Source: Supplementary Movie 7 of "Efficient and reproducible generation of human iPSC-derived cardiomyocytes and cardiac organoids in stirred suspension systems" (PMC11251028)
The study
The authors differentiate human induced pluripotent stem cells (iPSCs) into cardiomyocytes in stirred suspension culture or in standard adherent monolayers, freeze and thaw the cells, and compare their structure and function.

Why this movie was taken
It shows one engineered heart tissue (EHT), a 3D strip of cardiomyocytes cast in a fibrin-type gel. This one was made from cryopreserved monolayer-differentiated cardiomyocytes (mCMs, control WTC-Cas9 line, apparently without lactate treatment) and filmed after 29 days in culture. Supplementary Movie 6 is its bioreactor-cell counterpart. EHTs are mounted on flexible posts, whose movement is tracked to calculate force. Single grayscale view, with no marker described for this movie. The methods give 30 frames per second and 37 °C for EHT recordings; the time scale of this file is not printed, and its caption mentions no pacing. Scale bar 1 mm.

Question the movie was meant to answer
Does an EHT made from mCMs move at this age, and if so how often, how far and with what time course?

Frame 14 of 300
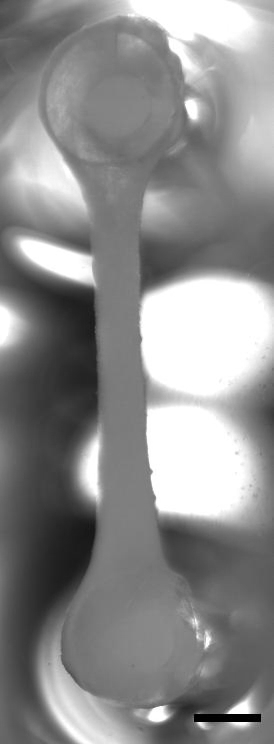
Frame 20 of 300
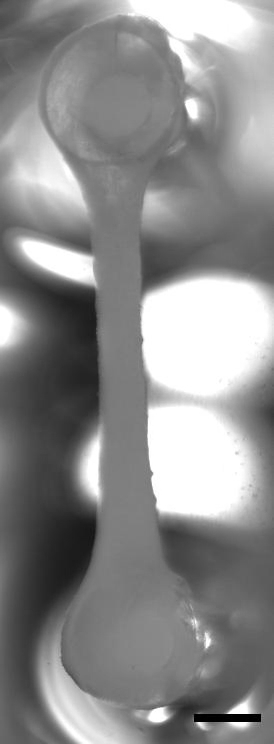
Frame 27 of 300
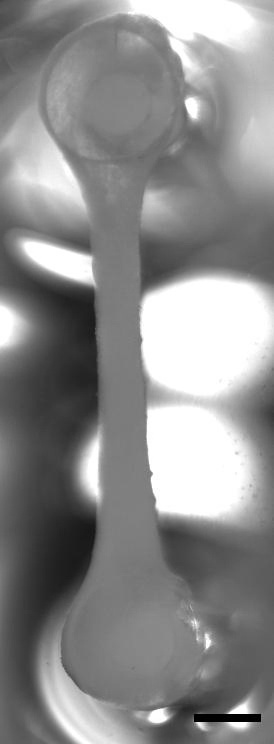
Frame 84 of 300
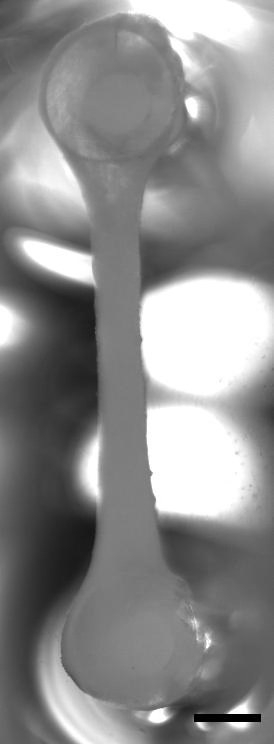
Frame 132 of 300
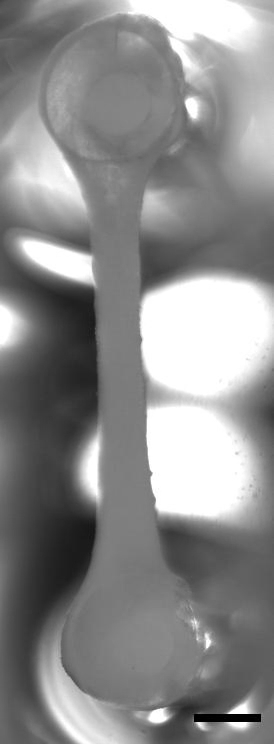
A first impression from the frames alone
The shaft bows sideways after peak shortening, as if one flank relaxes before the other. Seen: the notes measure a sideways bow of about 15 to 20 µm, largest about 0.1 s after peak shortening, at nearly unchanged width, repeated at the same phase and fading at rest. Geometry: a 20 µm bow over about 8 mm adds only about 0.13 µm of arc length, so it does not require appreciable slack. If it is an arc in a 0.7 mm wide strip, the two flanks would differ in strain by roughly 0.2%, about a fifth of the mean peak shortening of just under 1%. Inference: a modest left-right difference in relaxation time, cell density or stiffness could produce it, and end-to-end post tracking would miss this. Off-axis post recoil, viscous lag in the medium or out-of-plane motion remain possible. The strain estimate ignores tension, which would straighten the strip, and assumes a single smooth arc.

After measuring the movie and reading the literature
Weak heart strip bows sideways while relaxing
In one lab-grown heart-muscle strip, the middle swings about 17 micrometres to one side on all 11 beats measured, roughly 0.14 s after the strip is shortest, so half-relaxed and half-contracted tissue differ in shape; uneven relaxation is the likeliest cause but was not tested.

The cause proposed by the first reader, one flank relaxing before the other, could not be tested: interior tracking failed, and edge notches are too coarse for the expected flank difference. There is no calcium signal, second view or second mCM strip. What follows concerns one strip.

The movement itself is firm. Heart strips are judged by their posts, but here the middle does something the posts do not report. On 11 of 11 beats it swings right, both edges together, by about 1.15 px (17 µm), furthest 4-5 frames (about 0.14 s at 30 fps) after the posts are closest; width hardly changes. Post heads move sideways only about 0.2 px, in opposite directions.

The telling comparison is between equal shortening on the way in and out. At half shortening the shaft lies further right during relaxation in 11/11 beats and all seven bands, by 0.36 to 0.97 px, most in the upper middle. If elastic posts set the tension (inference), a fixed lopsidedness would give the same bow on both limbs, so something inside differs. Regions relaxing at different times is the simplest candidate. Simple lag fits less well: the bow is briefer than the twitch, and a relaxation-only term reaches R2 0.88 against 0.80 or less, though that model was chosen after seeing the data.

The comparison strip, from bioreactor cells, bows the same way, mainly in step with shortening. I first called its loop near zero; measured along the whole shaft this is true only of the upper and middle parts (0.01-0.17 px). Its lower shaft loops by 0.26-0.34 px in 15/15 beats. So the loop is much larger relative to shortening in the mCM strip, but not unique to it, and one strip each says nothing about cell source. Movies 8 and 9 could not test timing.

Two geometries remain open. Notches hint at asynchrony along the length: mid-shaft features peak early and mostly overshoot while posts return. And filming is from below through a short lens, with both strips bowing toward visible post structures, so a vertical bend seen obliquely is possible; left-right should not be taken literally.

The paper's EHT plots that I opened (Fig. 4, S7) use posts only. Its mCM sections are sparse and its 2D mCM cultures patchy, compatible with uneven relaxation but not evidence for it here. The nearest opened paper, PMC13492994, describes lateral deformation at peak contraction and asynchrony in microbundles. What remains new is the lateness and the loop: a new case of a known kind. Two orthogonal views with calcium imaging would decide it.

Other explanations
1. Asynchrony along the length acting on an off-centre mid-line: about 25%, part of the 55%. For: notch overshoot, early lower and late upper motion. Not separable from flank asynchrony here.
2. Out-of-plane bend seen obliquely: about 30%. For: filmed from below with an 8 mm lens; post structures lie to the right of the heads, and movie 6 bows the same way, so vertical motion could project as sideways. Constant width does not exclude it. It changes the plane; it would still need a cause for the rise-fall difference.
3. Viscous lag or fluid drag: about 15%. Against: the bow is sharper than shortening and lag fits are poorer; movie 6 relaxes about 9.6 times faster in px/frame, with centre loops of only 0.01-0.17 px in the upper and middle bands. For: its lower shaft does loop (0.26-0.34 px), and its higher tension would resist drag, so this comparison is not decisive.
4. Post recoil or head rotation: about 5% for the late part. Heads move about 0.25 px at most, and bottom rotation peaks with shortening; it probably explains the early lower-shaft component.
5. Camera, compression or refraction artefact: under 3%. Both edges agree over different backgrounds in 11/11 beats, although some left background patches do move.
Rivals 1 and 2 overlap with the main explanation, so figures do not sum to 100%.

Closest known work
Nearest: PMC13492994 (opened in passages): 670 cardiac microbundles; second principal component of displacement at peak contraction is lateral deformation, with asynchrony and heterogeneity metrics. Same: sideways motion and regional asynchrony are recognised. Left as new: sideways motion that peaks after shortening, and a rise-fall loop at matched shortening, in a fibrin EHT; neither was in the passages read.
PMC10965069 (opened in passages): heterogeneous strain and lack of subdomain synchrony in microbundles; no late bow in passages read.
PMC8828044 (opened in passages): fibrin human EHTs paced from one end show end-to-end calcium waves and lower force than symmetric pacing; no shape change in passages read.
PMC11304080 (opened in passages): pillar tracking in both image directions; pillars only.
PMC12895230 (abstract opening only): pillars give global force and miss local stress.

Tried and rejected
Interior texture tracking for axial strain and flanks: inconsistent, rejected. Edge-notch flank strain: known shifts recovered only as 0.74-1.15 px, bands disagree, hint only. Post translation rejected as carrier of the bow; low-pass, pure-delay and symmetric velocity models fit less well but are not excluded. Movie 6 as a clean negative: rejected, its lower shaft loops and its left and right edges often disagree in sign because width changes by 2-4 px. Movie 9 timing: edges uncorrelated or opposed in most bands. Movie 8: middle moves 1.3 px across the strip, in step with beats as far as the coarse sampling shows. Literature searches gave no direct match.

